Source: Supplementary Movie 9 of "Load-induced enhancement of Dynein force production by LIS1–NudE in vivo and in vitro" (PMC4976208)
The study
The authors hold single lipid droplets, which motors carry along microtubules, in a fixed optical (laser) trap inside living COS1 cells, and test how the motors behave under this load and what dynein regulators contribute.

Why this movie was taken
It is one of a set of typical examples of a trapped droplet in a COS1 cell. No knockdown is mentioned for it, so the cell is presumably untreated. It is a single-panel, label-free transmitted-light (DIC) view; there is no fluorescent marker. In DIC each lipid droplet has a light side and a dark side. The trap itself is not labelled; in a related movie it is near the centre of the field. The printed words 'Plus Ends' are at the top; in these cells microtubule plus ends point mostly towards the cell periphery and minus ends towards the cell centre. A time-of-day clock is printed and runs from 16:57:39.25 to 16:57:56.67, about 17.4 s over 258 frames. Scale bar 1 µm.

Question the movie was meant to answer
How does a droplet held in a fixed optical trap move over time, in which direction, and does it stay in the trap?

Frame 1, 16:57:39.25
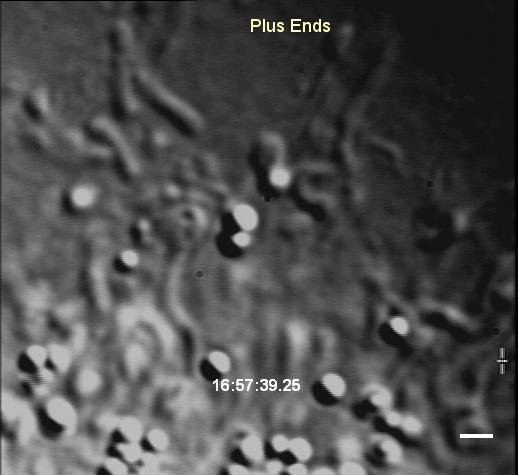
This is the thin outer region of a living COS1 cell, where lipid droplets, stores of neutral lipid wrapped in a phospholipid monolayer, share the cytoplasm with long, thread-like organelles that are probably mitochondria. Lipid refracts light more strongly than cytosol, so droplets stand out sharply without a label, and the same property lets a laser trap hold them. In work on these and other cells, kinesin carries droplets toward microtubule plus ends, here mostly toward the periphery near the printed label, while dynein with its regulators, such as dynactin, LIS1 and NudE/NudEL, pulls them toward the cell centre. The trap acts like a spring: the farther motors drag a droplet from its centre, the harder it pulls back, so displacement reports motor force, and a droplet may stall, detach and snap back, or escape.

At this moment droplets crowd the side toward the cell centre, while only a few lie scattered peripherally, a distribution that fits net dynein-driven transport but does not prove it. Two droplets touch near mid-field, and this pair may include the trapped one, though the trap is unmarked. A single frame cannot show which droplets are bound to microtubules, moving or under load; this is the starting position for judging later displacement.

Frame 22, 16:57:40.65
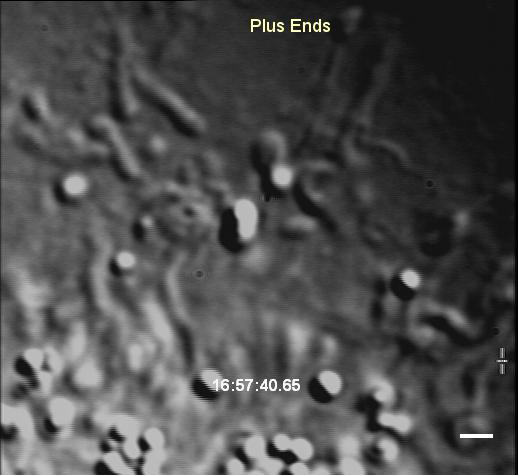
Motors are moving individual droplets in opposite directions within the same cytoplasm, so neither polarity dominates. The isolated droplet on the right flank ran about 1.4 µm toward the plus ends, at roughly 1.5 µm/s at first and then about half that. This is probably a kinesin-driven run slowed by crowding, an obstacle or opposing dynein. A droplet nearer the cell centre held still for about a second, then abruptly moved some 0.7 µm inward at over 1 µm/s, as if dynein had just engaged or won out. Most neighbouring organelles kept their places, so these are separate transport events rather than flow or cell drift.

In the mid-field pair, the smaller droplet shifted peripherally by a few tenths of a micrometre against its larger partner, which barely moved. Their outlines now overlap; this may be one sliding over the other and does not show fusion. The pair's limited travel fits confinement by the trap, but tight anchoring would look similar.

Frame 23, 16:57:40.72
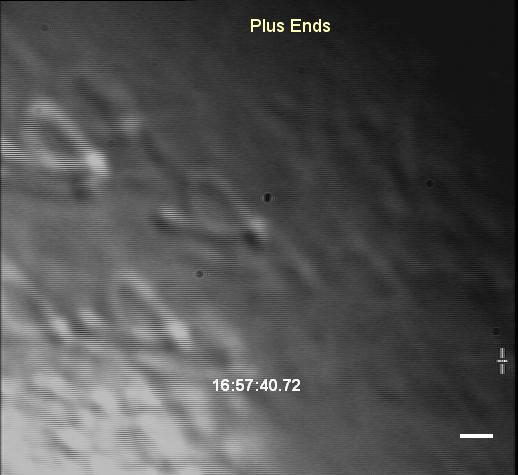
Motor transport cannot be read in this instant, because the whole cell was displaced relative to the optics. Over 0.07 s, the droplets and thread-like organelles smear into matching hooked streaks spanning up to about 3 µm, implying roughly 40 µm per second or more. Kinesin or dynein moving at the roughly 1 to 1.5 µm/s seen earlier would carry a droplet only about 0.1 µm in that time, and would not drive every organelle along the same path. Fixed specks in the optics stay sharp, so the specimen moved, not the camera.

The operator was probably shifting the stage to bring a chosen droplet to the fixed trap, although an accidental jolt would look similar. The loss of distinct droplets is motion blur, perhaps with defocus, not escape or dissolution. My earlier suggestion that the mid-field pair was confined by the trap is now weaker, since trapping may not yet have begun; displacement under load must be judged from the position after this move.

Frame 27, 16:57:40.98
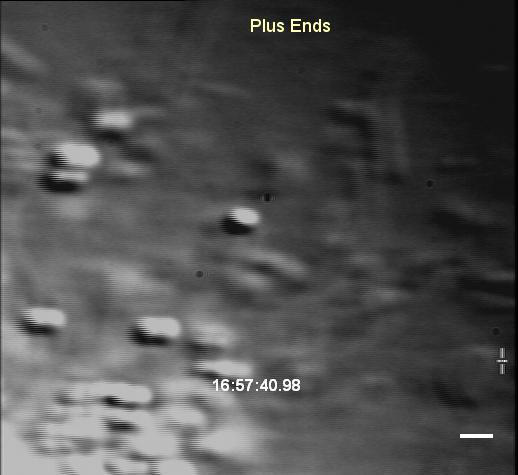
The cell is still being carried with the stage, so these displacements are not motor transport, but the movement is slowing and the droplets are becoming distinct again. They swing back and forth together along one axis, and in the last 0.06 s several droplets shift by the same 0.6 µm or so, about 10 µm/s and several times faster than the earlier motor-driven runs. Their reappearance as compact bodies supports motion blur over dissolution.

An isolated droplet now lies near mid-field, while a large-and-small touching pair sits off to one side. This is probably the earlier mid-field pair, and the isolated droplet probably the one that ran toward the plus ends, though the blur breaks their tracks; if so, the pair was likely not the trapping target. The operator may be bringing the isolated droplet to the trap. It still shifts with its neighbours, so the trap is not yet visibly holding it, and motor force cannot yet be judged.

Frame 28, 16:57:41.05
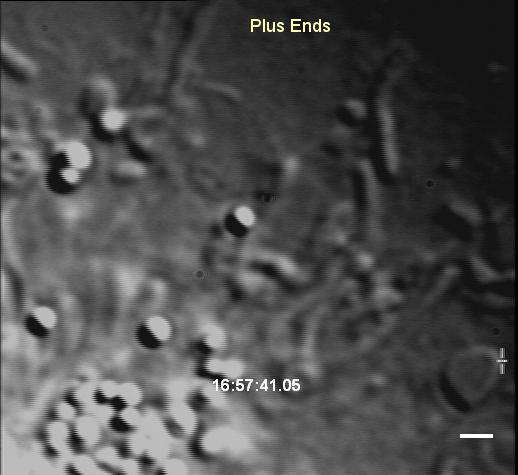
The cell has nearly come to rest relative to the optics, so the stage move no longer hides motor transport, although a slow residual slide may continue. Over this 0.07 s the droplets settle within about 0.1 µm of where they were, a shift too small and too brief to assign to kinesin or dynein. The smeared mass nearer the cell centre resolves into many separate round droplets, and the thread-like organelles regain their outlines, confirming that the move blurred these structures without dissolving them. The large-and-small pair still shows two distinct bodies, so its earlier overlap was contact rather than fusion.

The isolated droplet, about 0.8–0.9 µm across, now sits near mid-field, and is probably the one chosen for the trap. It keeps its place, but its neighbours move almost as little, so its stillness does not yet show capture. The test will be whether it makes excursions and returns to this position.

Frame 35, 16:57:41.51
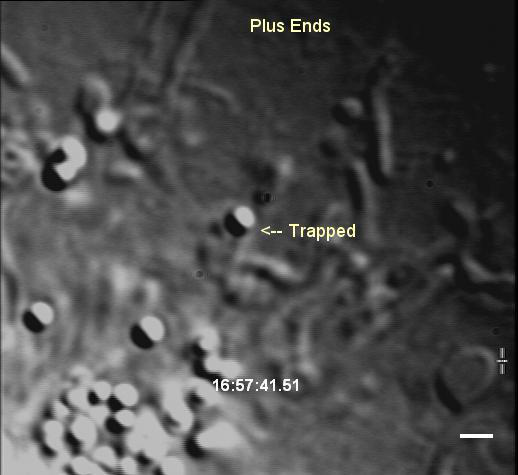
The trap now appears to be holding the isolated droplet. The surrounding cytoplasm slides past it: neighbouring droplets, the large-and-small pair and the thread-like organelles shift mostly together by roughly 0.15–0.2 µm over 0.46 s, sideways to the plus-end direction and mostly in the first quarter of a second. The droplet labelled "Trapped" stays within a few hundredths of a micrometre of its place in the optical field. A motor run that happened to cancel this drift is unlikely; the slide is probably the stage settling.

The droplet can therefore shift relative to its surroundings, so it is not rigidly anchored to them, although a slack or pivoting link to a microtubule remains possible. It shows no excursion toward either microtubule end. Its motors may be unbound, or bound but not yet pulling it measurably from the trap centre. Later displacements must be judged after subtracting any cell drift.

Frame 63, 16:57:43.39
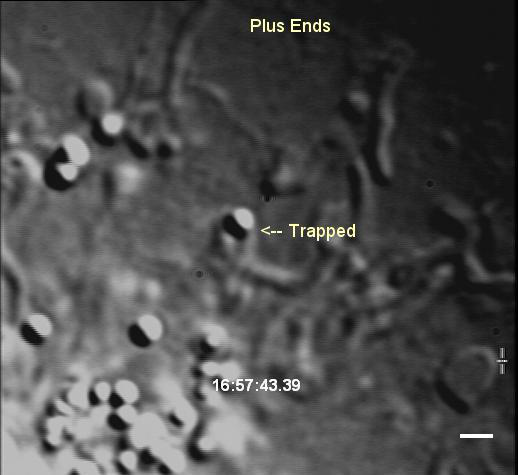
The trapped droplet is released and snaps inward, the first visible sign of load on it. It first creeps about 0.05 µm further toward the plus ends, then at 42.45 jumps about 0.11 µm toward the cell centre within one 0.07 s frame, at 1.6 µm/s or more, and stops dead. Its neighbours and the organelles around it do not jump, so this is not cell drift. A weak plus-end pull, perhaps by kinesin, may have held it off centre until the link let go and the trap spring drew it back. In other work on these cells, droplets that fail to escape likewise fall back quickly to the trap centre [PMC6335402]. A tether stretched by the stage move, or a brief dynein step, would look similar.

Motors are active elsewhere. The untrapped droplet on the left flank barely moves until 43.05, then jumps about 0.4 µm toward the cell centre within 0.34 s, at over 1 µm/s; dynein engaging, or winning out over opposing motors, is likelier than drift because its neighbour hardly shifts. Another body, slightly out of focus, leaves the large-and-small pair, travelling roughly 1.5 µm, mostly sideways, probably along a differently oriented microtubule. The pair's smaller droplet separates more visibly from its partner, again arguing against fusion.

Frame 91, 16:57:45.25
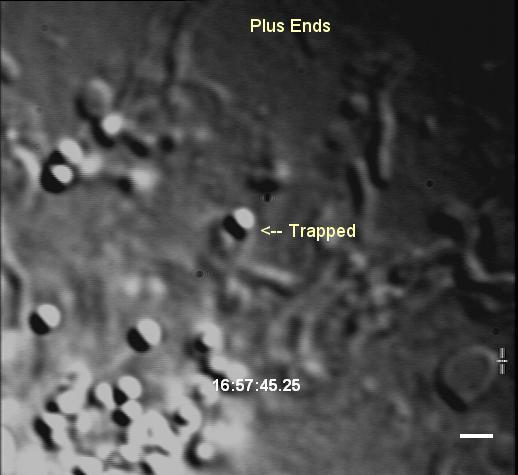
The trapped droplet rests where its snap left it and shows no motor-driven excursion: over 1.86 s it stays within about 0.03 µm of that position, even as nearby droplets change places relative to it. Such steadiness suggests that this is the trap centre, so the earlier jump was probably a release rather than a dynein step, which should strain the trap spring and tend to be pulled back. Its motors may be detached or inactive, or engaged but producing too little net force to move it visibly against the trap.

Outside the trap, the droplet on the left flank reverses its earlier inward jump and moves about 0.4 µm back toward the periphery, mostly between 43.7 and 44.9, at only about 0.3 µm/s. Its neighbour shifts slightly inward, so this is not whole-cell drift. Kinesin against drag or opposing dynein could produce such slow travel, but so could relaxation of a stretched attachment. Droplets nearer the cell centre also rearrange, and the out-of-focus body beyond the large-and-small pair creeps a further 0.3 µm or so, mostly sideways, much slower than before.

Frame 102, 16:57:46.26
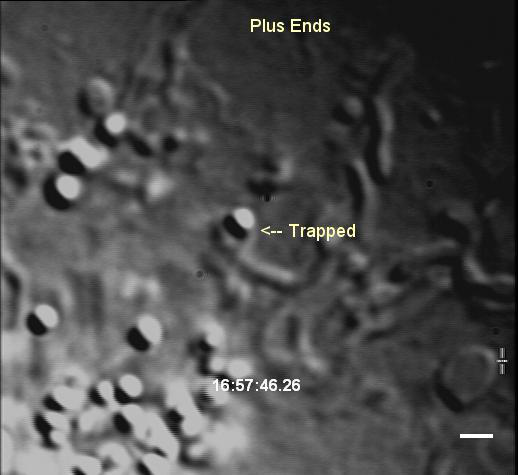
The trap still holds its droplet, and motors have not visibly displaced it in this second: it stays within a few hundredths of a micrometre of its place. A thread-like organelle, probably a mitochondrion, bends and appears longer just beside it, so the surrounding cytoplasm is remodelling while the droplet stays put.

The untrapped pair, by contrast, is being pulled apart. The droplet nearer the cell centre moves inward by about 0.4 µm, fastest from 45.39 to 45.65 at nearly 1 µm/s, then slowing to a near halt. Its partner shifts roughly 0.3 µm, mostly sideways, exposing outlines that had overlapped, so the two never fused. Other free droplets hardly move, which argues against drift. Dynein probably drove the inward step, although release of a stretched contact could also contribute.

The out-of-focus body beyond them moves another 0.5 µm or so, mostly sideways and faster than before, while the left-flank droplet has nearly stopped.

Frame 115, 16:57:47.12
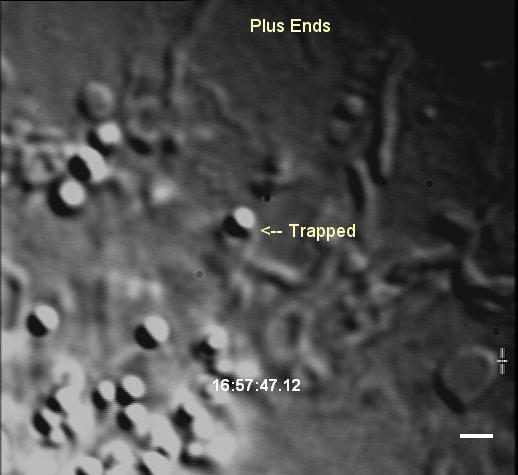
The trap still holds its droplet with no resolvable excursion toward either microtubule end over 0.86 s, so any attached motors are producing too little net force to shift it visibly.

The free droplets in the cluster lateral to it rearrange instead. The most peripheral of the three in-focus droplets creeps about 0.35 µm inward at a fairly steady 0.4 µm/s, while the middle one moves about 0.3 µm inward and sideways, mostly after 46.5. They end closer together as separate bodies, so this is crowding rather than fusion. Dynein against drag or opposing kinesin could drive such slow travel, but so could a pull through shared cytoplasm, since the third droplet follows by about 0.2 µm.

Nearer the cell centre, another droplet slides about 0.2 µm sideways while the left-flank droplet barely moves, so drift alone does not explain this. A thread-like organelle, probably a mitochondrion, straightens farther out, another sign of local forces in the cytoplasm.

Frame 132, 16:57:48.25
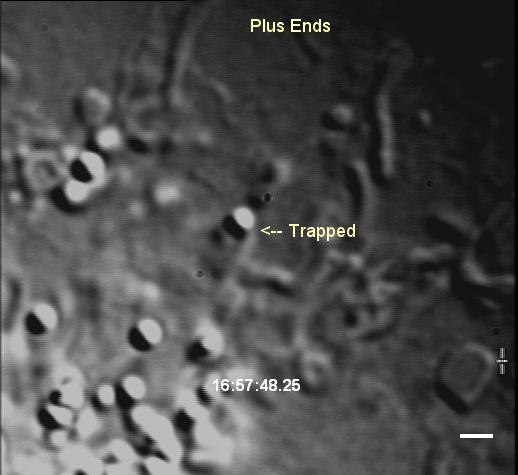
The trap still holds its droplet over this 1.13 s: it stays within a few hundredths of a micrometre of its place, so any engaged motors still produce no visible net displacement.

Free organelles keep moving. A small, low-contrast droplet-like body in the outer cytoplasm creeps about 0.4–0.5 µm inward and sideways, at roughly 0.4 µm/s on average. Dynein against drag or opposing kinesin could drive this, though a nearby thread-like organelle also shifts sideways, so local cytoplasmic movement may contribute. Nearer the cell centre, two free droplets shift together by about 0.2 µm sideways, more than the left-flank droplet, which suggests a shared local pull.

In the lateral cluster, the middle and innermost droplets come to overlap in projection but remain distinguishable, so fusion is not shown. Some 3.5 µm inward of the trapped droplet, an oval, ring-like organelle loses its closed outline; it may be remodelling or tilting out of focus, too far away to say anything about the trapped droplet.

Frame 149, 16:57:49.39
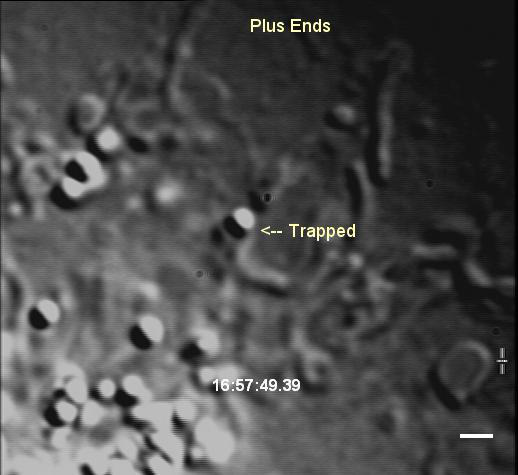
The trap still holds its droplet, with no resolvable shift toward either microtubule end over 1.14 s. Motors on it may be detached, inactive or too weakly engaged to move it visibly.

Transport is liveliest in the crowded cytoplasm nearer the cell centre. Droplets there change neighbours within tenths of a second, some with comb-like edges that mark fast movement. Motors probably pull several of them at once, but crowding and focus changes prevent me from following individuals or assigning kinesin or dynein. The more isolated droplets move much less: the left-flank one shifts about 0.15–0.2 µm, partly outward, while the one farthest to the other side shifts about 0.2 µm sideways in the opposite direction, so uniform drift does not explain them.

Beside the trapped droplet, a thread-like organelle, probably a mitochondrion, now appears as a continuous hook, having bent or come into focus. Its changing shape does not visibly displace the droplet. In the lateral cluster, two droplets overlap further but remain distinguishable, so fusion is still not shown.

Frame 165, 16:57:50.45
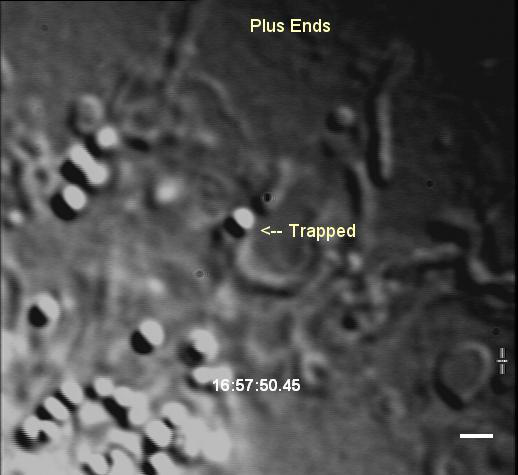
The trap still holds its droplet, with no resolvable excursion over 1.06 s. The thread-like organelle beside it, probably a mitochondrion, curves into a broader arc without visibly moving the droplet.

Fast transport appears in the crowd nearer the cell centre. After little movement until 49.6, one droplet at the edge of the crowd moves roughly 0.9 µm sideways and inward by 50.12, at about 1.6 µm/s, pauses, then seems to move again. The droplets near it spread into an oblique row. A motor run along a locally slanted microtubule is likely, perhaps on a track shared by the row, but contact with moving neighbours could also arrange them this way. The direction is too oblique, and identities too uncertain in the crowd, to assign dynein with confidence.

In the lateral cluster, the droplet nearer the cell centre creeps about 0.3 µm inward and separates from its overlapping neighbour, so those two had not fused. The left-flank droplet barely moves, which argues against cell drift.

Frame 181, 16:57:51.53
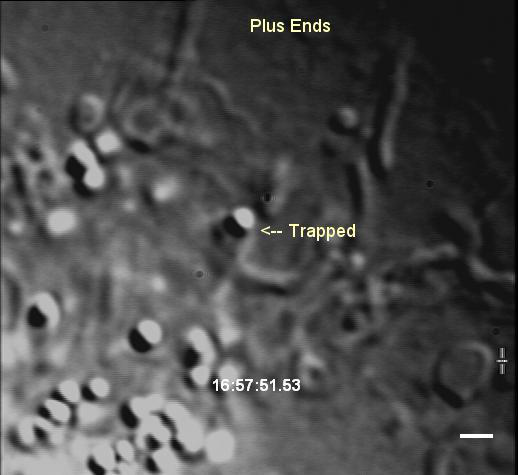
The trap still holds its droplet with no resolvable excursion over 1.08 s, but a free droplet makes a rapid inward run. In the lateral cluster, the droplet nearest the cell centre, which crept inward earlier, stays put until about 51.0. It then breaks from its neighbours and moves roughly 0.7–0.8 µm, mostly inward, by 51.53, at up to about 2 µm/s. Dynein probably drives this, perhaps after opposing motors or a contact let go; recoil of a stretched link is less likely over this distance. Its dark side vanishes as it goes, so it is probably also changing depth rather than changing composition.

Nearer the centre, one of the slanted rows breaks up as a droplet separates from its companions, so those droplets were not firmly linked. Beside it, an out-of-focus body emerges from a small group by 51.33 and ends farther out; its crowded origin hides whether kinesin carried it. The left-flank droplet barely moves, arguing against drift.

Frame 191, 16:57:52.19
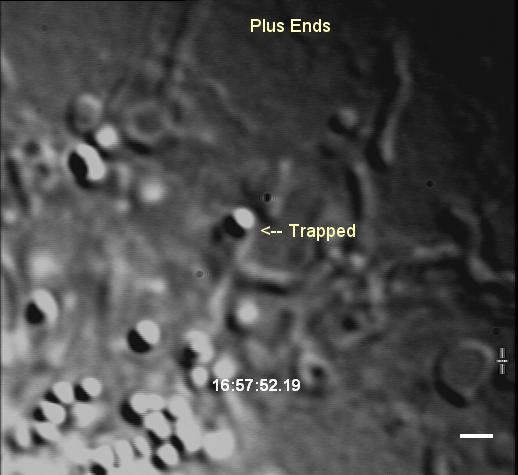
Dynein probably continues to carry the free droplet that broke from the lateral cluster. It runs another 1.4 µm or so inward at a fairly steady 2 µm/s, with no visible pause, and now has little in common with elastic recoil, which should slow as tension releases. It fades as it travels, consistent with its track leading it farther out of focus.

Nearer the cell centre, a body that is probably the one just seen leaving a small group travels roughly 0.8 µm outward and sideways at just over 1 µm/s. It sharpens into a droplet with a dark side, so it is also entering focus. The now clearer path makes kinesin the likelier driver. A third free droplet waits until about 51.7, then shifts 0.3–0.4 µm, mostly sideways.

The trapped droplet shows no resolvable excursion, although transport is active in both directions around it. In the lateral cluster, two droplets overlap further into one compact outline; this could be stacking, and fusion is not shown.

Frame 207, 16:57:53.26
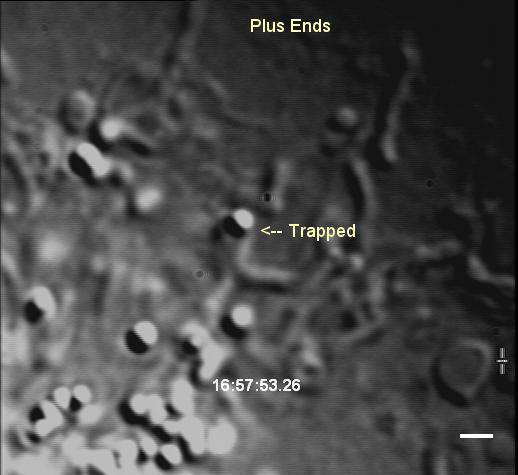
Opposing transport is showing up on single free droplets. The droplet that ran inward from the lateral cluster goes some 0.4 µm farther, then, still out of focus, appears to turn round beside the left-flank droplet at about 52.8. By 53.26 it has come back outward roughly 0.9 µm at about 2 µm/s, along nearly the path it went in on, so kinesin probably took over from dynein; exchange with another body at the turn cannot be ruled out. The droplet that had come outward into focus, between the trapped one and the cell centre, goes about 0.25 µm farther by 52.53, then reverses within 0.2 s and returns about 0.3 µm at over 1 µm/s. It then only creeps; dynein probably took over, although recoil of a stretched link could do this over so short a distance.

In the lateral cluster, the most peripheral in-focus droplet moves some 0.4–0.5 µm outward by 52.53, then slips partly back, perhaps as kinesin let go. Its overlapping neighbours stretch back into an elongated outline, favouring stacking over fusion. Nearer the cell centre, two small droplets merge in outline by 53.26; out-of-focus overlap could explain this. The trapped droplet still makes no resolvable excursion.

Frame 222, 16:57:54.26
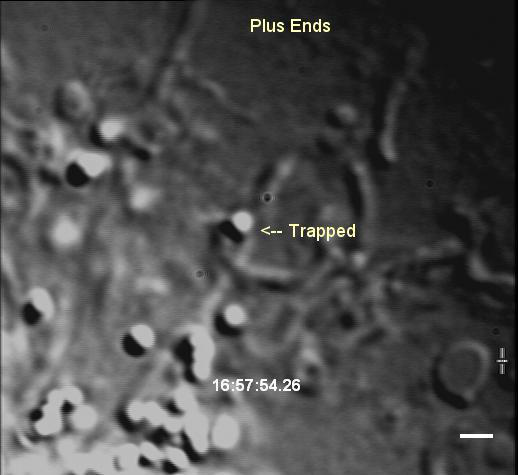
Motors have probably begun to pull the trapped droplet inward. It holds its place until about 53.9, then within 0.3 s shifts about 0.1 µm toward the cell centre and slightly sideways, and stays there. Neighbouring droplets and organelles do not share this shift, so cell drift does not explain it. Held displacement against the trap fits dynein engaging under load; a push from a passing organelle or a shift in trap position is less likely. There is no escape yet.

Kinesin probably continues to carry the returning out-of-focus droplet outward, between the left-flank droplet and the lateral cluster. It travels about 0.8 µm more at roughly 1.2 µm/s until 53.92, brightening as it retraces its inward path, then stops and slips back roughly 0.2 µm. That could be partial detachment under drag, recoil of a stretched link, or dynein briefly winning.

In the lateral cluster, the overlapping pair is steady until 53.80, then pivots within about 0.12 s as one droplet shifts some 0.3 µm inward past its partner. A motor pull or sudden release of a strained contact could produce this. Nearer the cell centre, bodies pack into a compact column, and the droplet that had reversed now creeps about 0.2 µm, mostly sideways.

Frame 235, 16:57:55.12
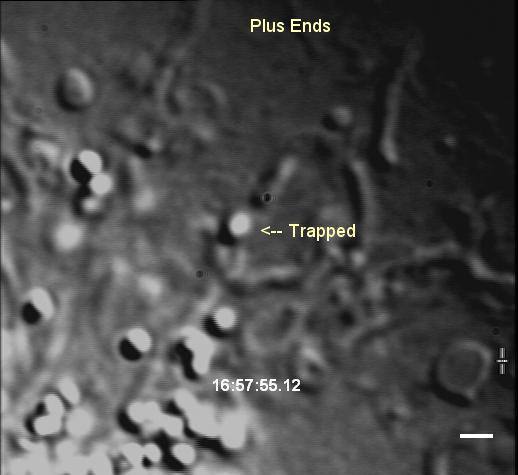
Dynein is probably pulling the trapped droplet against the trap. It creeps a further 0.1–0.2 µm inward and sideways, pausing around 54.7–54.9 before advancing again, and ends roughly 0.2–0.3 µm from its long-held place. It never falls back, so the motors seem to hold their ground as the trap's restoring force grows. The left-flank droplet stays put, which argues against cell drift; a slight change in focus makes the distance, but not the direction, uncertain.

In the lateral cluster, dynein probably drives two successive inward runs. The most peripheral in-focus droplet travels about 1.6 µm inward at nearly 2 µm/s on average and passes close beside the larger droplet, which hardly moves. A smaller droplet emerges from the inward side of that larger one by 54.86 and moves a further 0.6 µm or so by 55.12, at about the same speed. The two may share a microtubule or follow parallel ones. The smaller droplet is probably the larger one's overlapping partner, which would settle that the two were stacked rather than fused, though it could also have risen from another depth. The droplet between the trap and the cell centre creeps about 0.3 µm sideways, mostly before 54.73.

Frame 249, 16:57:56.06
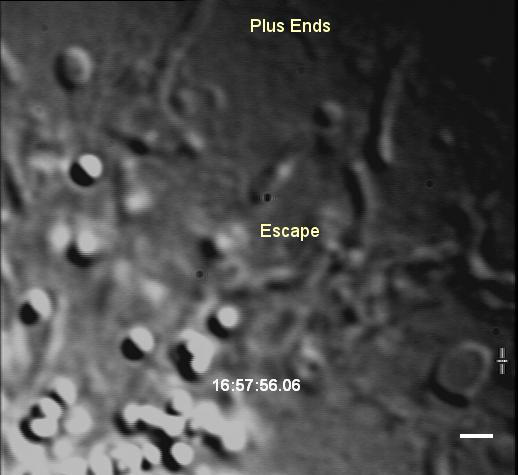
Motors, probably dynein, complete the escape of the trapped droplet. Until about 55.5 it continues its slow inward creep, at a few tenths of a micrometre per second; it then accelerates and moves 0.6–0.7 µm farther inward and sideways at roughly 1.1 µm/s, without snapping back, ending about 0.9 µm from its long-held place. The left-flank droplet barely moves, while a low-contrast body in the outer cytoplasm creeps some 0.7 µm outward, so cell drift cannot explain this. The slow start and fast finish fit motors first working against the trap's rising pull, then passing beyond its reach, where that pull fades. The droplet also fades and its image doubles, probably because it leaves focus; that change in depth could have helped it out. The authors mark this as "Escape". The earlier inward creep runs directly into it, so it was the beginning of this same pull.

In the lateral cluster, two inward-moving droplets become one visible outline by 55.47; one continues inward for over 1 µm at about 2 µm/s, also probably dynein-driven. The other may be overlapped or out of focus, so fusion is not shown.

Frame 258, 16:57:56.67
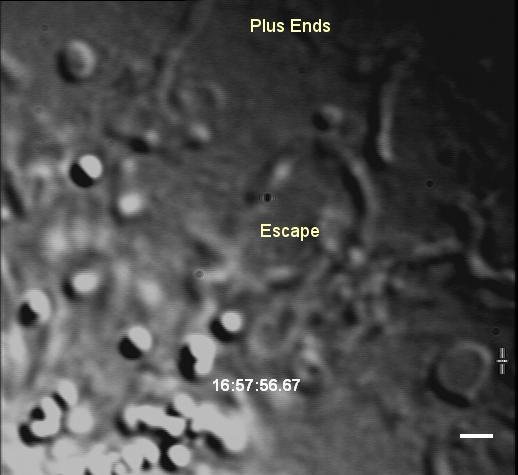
The escaped droplet does not snap back to its trapped position by the end of the movie, so this was a lasting escape rather than a pull followed by detachment. It keeps moving inward and sideways with little pause, about another 0.3 µm by 56.33 at roughly 1 µm/s, which puts it some 1.2 µm from where the trap had held it. This is close to the speed of its escape and of many free droplets, as expected if dynein now carries it free of load. Its dark side then weakens and vanishes within about 0.2 s, leaving only a faint smear that cannot be followed; it is probably moving out of focus, since dissolution is unlikely so quickly.

A free droplet in the lateral cluster shows a clearer inward run, probably also dynein-driven: about 1.1 µm in 0.61 s, slowing from roughly 2.5 to 1.5 µm/s, while its fading dark side suggests a change in depth. The blurred bodies it leaves behind may include its former companion, favouring overlap over fusion. The droplet between the trap and the cell centre shifts only about 0.2 µm, mostly inward after 56.4, while the left-flank droplet stays put, arguing against drift.

